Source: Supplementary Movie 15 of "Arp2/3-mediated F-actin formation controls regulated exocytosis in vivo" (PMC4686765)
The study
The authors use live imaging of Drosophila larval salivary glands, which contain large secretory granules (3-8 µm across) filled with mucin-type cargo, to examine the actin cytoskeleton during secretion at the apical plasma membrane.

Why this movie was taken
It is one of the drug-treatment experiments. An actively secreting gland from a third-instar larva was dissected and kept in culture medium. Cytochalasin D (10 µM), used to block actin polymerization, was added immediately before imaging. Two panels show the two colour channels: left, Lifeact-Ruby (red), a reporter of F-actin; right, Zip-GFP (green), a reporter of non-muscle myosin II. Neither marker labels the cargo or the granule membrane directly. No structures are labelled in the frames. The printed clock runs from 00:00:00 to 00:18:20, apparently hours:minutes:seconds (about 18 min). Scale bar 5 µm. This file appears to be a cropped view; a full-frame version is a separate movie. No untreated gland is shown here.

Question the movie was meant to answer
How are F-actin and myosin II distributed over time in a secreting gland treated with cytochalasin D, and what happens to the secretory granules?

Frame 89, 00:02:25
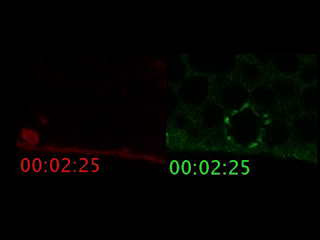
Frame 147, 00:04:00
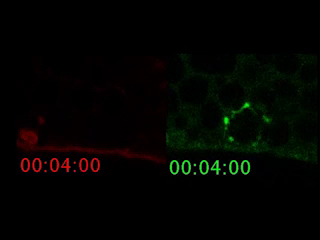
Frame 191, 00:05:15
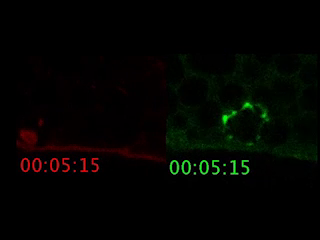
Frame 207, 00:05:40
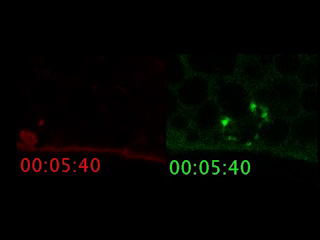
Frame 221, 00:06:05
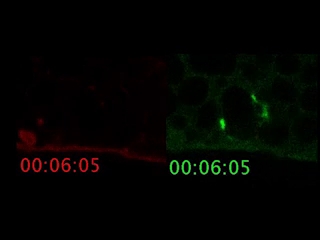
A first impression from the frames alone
Myosin II reaches one stalled compartment in three successive waves without a detectable F-actin coat. Seen: Zip-GFP builds up, clusters and is lost about three times on the same compartment (about 1:30-7:00, 7:25-11:55, 12:25-17:00), with starts roughly 5-6 min apart. Lifeact shows at most a trace there. Pattern: wave 1 condenses into coarse clusters, wave 2 into a bar, and wave 3 stays mostly fine beads. Known: one contraction normally ends a granule's cycle in this gland, and negative feedback between actin and Rho has been described there. Inference: a stalled fused membrane may behave as a relaxation oscillator whose off-phase needs little or no actin. Alternatively, each wave may be triggered by membrane newly added at a merger. Both main mergers preceded a wave, but the third granule's merger drew none in about 4.5 min.

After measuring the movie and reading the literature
Myosin returns repeatedly to granules that cannot empty
In one fly salivary gland treated with an actin-blocking drug, myosin II coated and left three stuck secretory compartments more than once, without a visible actin cycle in the one compartment where actin was measured; five of eight returns followed a visible merger with another granule, two did not, and one was not assessed.

What could not be tested comes first: why myosin returns. There is no Rho or membrane sensor, no third dimension, and only one cytochalasin gland with a myosin marker. Mergers were scored by eye without blinding or a chance rate.

Normally a fused glue granule gets one actin coat, then myosin, and is squeezed empty; one untreated granule shows this, in a movie too short to test recurrence. In cytochalasin D the granule stays open, swells and merges with neighbours.

The reader's three waves are real: starts near 1:00-1:30, 7:30 and 12:30-12:50. Loss after the first is incomplete. At myosin-bright pixels Lifeact rises only 0.04, 0.15 and 0.56 grey levels while green rises three- to fourfold. The cortex and an already coated granule are plain in the same channel, so a normal coat is excluded. A thin layer is not: red sits weakly along the rim, falls after waves 1 and 2, and an earlier spatial comparison showed a small excess.

The full-frame movie contains the clip from about 24 min. Three compartments there show eight repeat waves. Five follow a visible merger, two do not, and one was not assessed. In the clip, waves 2 and 3 follow mergers by under 2 min and begin partly on the added side. The same compartment is then quiet until a double merger at 46.5-47.2 min, and a coat starts near 50.2 min at an added corner. Two other compartments show caps on newly added ends.

Against this, the left granule at 35.2 min and the middle compartment at 60.8 min re-fired with no merger in plane. A corner patch at 63.9 min also lacked a clear one. Wave 3 re-coats old membrane. One merger of six, the third granule's, drew nothing for about 8 min, although that granule had already worn a myosin crescent. A fixed clock is unlikely for the main compartment, but an excitable membrane that mergers can reset remains open. The latrunculin pair mostly shows coats that accumulate, within 13 min.

The paper prints this recording in Supplementary Fig. 5b, where coat, near-loss and return can be seen at 9, 12 and 15 min, but comments only on missing actin. The nearest paper I opened, PMC10501449, calls actin essential for myosin localization here. What is left as new is repeated myosin rounds without a visible actin cycle, in one gland. Segal 2018, possibly closer, could not be opened.

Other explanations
1. Autonomous re-firing (relaxation oscillator). For: clip intervals ~5-6 min; 2 of 8 repeats with no visible merger, 4.2 and 6.3 min after the previous peak. Against a fixed period in the main compartment: ~13-14 min from wave 3 onset to the next, which followed a merger. Fixed clock ~0.1; excitable membrane that mergers or stretch can reset, ~0.3. Not separable here.
2. Myosin moved out of plane or focus drift (~0.1). For: single plane, no 3D test possible. Against: neighbours stay sharp, control region flat, new coats start as beads in new places.
3. Hidden actin cycle: thin residual layer ~0.3, normal coat ~0.03. For: wave 3 red rises 0.56 level, red falls after waves 1 and 2, weak red lies along the rim; cytochalasin D need not remove all filaments (established knowledge). Against: red barely changes while green rises 3-4 fold.
4. Contraction-linked loss: clusters condense, then dissolve as the compartment swells. Wave 1 condenses and wave 2 becomes a bar before loss. Explains the off-phase and is compatible with the main explanation; untested.
5. Display or splice artefact (~0.01).

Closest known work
Nearest opened: PMC10501449 (passages), same gland. It says F-actin precedes and is essential for myosin II localization (citing Rousso 2016), that Rho1 activates Dia and ROCK in parallel after fusion, that ROCK inhibition stalls vesicles, and that BAR-protein knockdown gives compound exocytosis. Left as new against it: repeated myosin rounds on a merged, stalled compartment with no detectable actin coat.
PMC4686765 (source, opened by passages and figures): same data; compound fusion and absent actin reported, repeats visible in Supp. Fig. 5b but undescribed.
PMC10038153 (passages): Zip arrives ~22 s after Lifeact; no repeats in those passages.
PMC4359923 (abstract only): ROCK/MLCK and actin coat contraction in alveolar cells.
PMC5940311 (Segal 2018; not in the open collection; citation seen): from memory, blocked contraction gives repeated actin-coat cycles via actin-dependent RhoGAP feedback. A lead, not a test; it may already contain myosin or latrunculin data that remove the novelty. Rousso 2016 was not found.

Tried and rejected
Automatic tracking in the low-resolution full frame failed by leaking into neighbours or jumping between granules; those curves are not used, and fixed regions replaced them. A first red-channel control used the wrong rows (corrected). A hot-versus-near comparison gave red excesses of 0.46, 1.97 and 2.82 levels for waves 1-3, which went against "no actin"; before/peak values at the same pixels differ by only 0.04-0.56, so most of the excess was there before the wave, but this does not exclude a thin standing layer. A fixed-period oscillator was rejected for the main compartment only. Not run: injected-signal detection limit, chance rate for merger-wave pairs, blinded merger scoring, 3D.

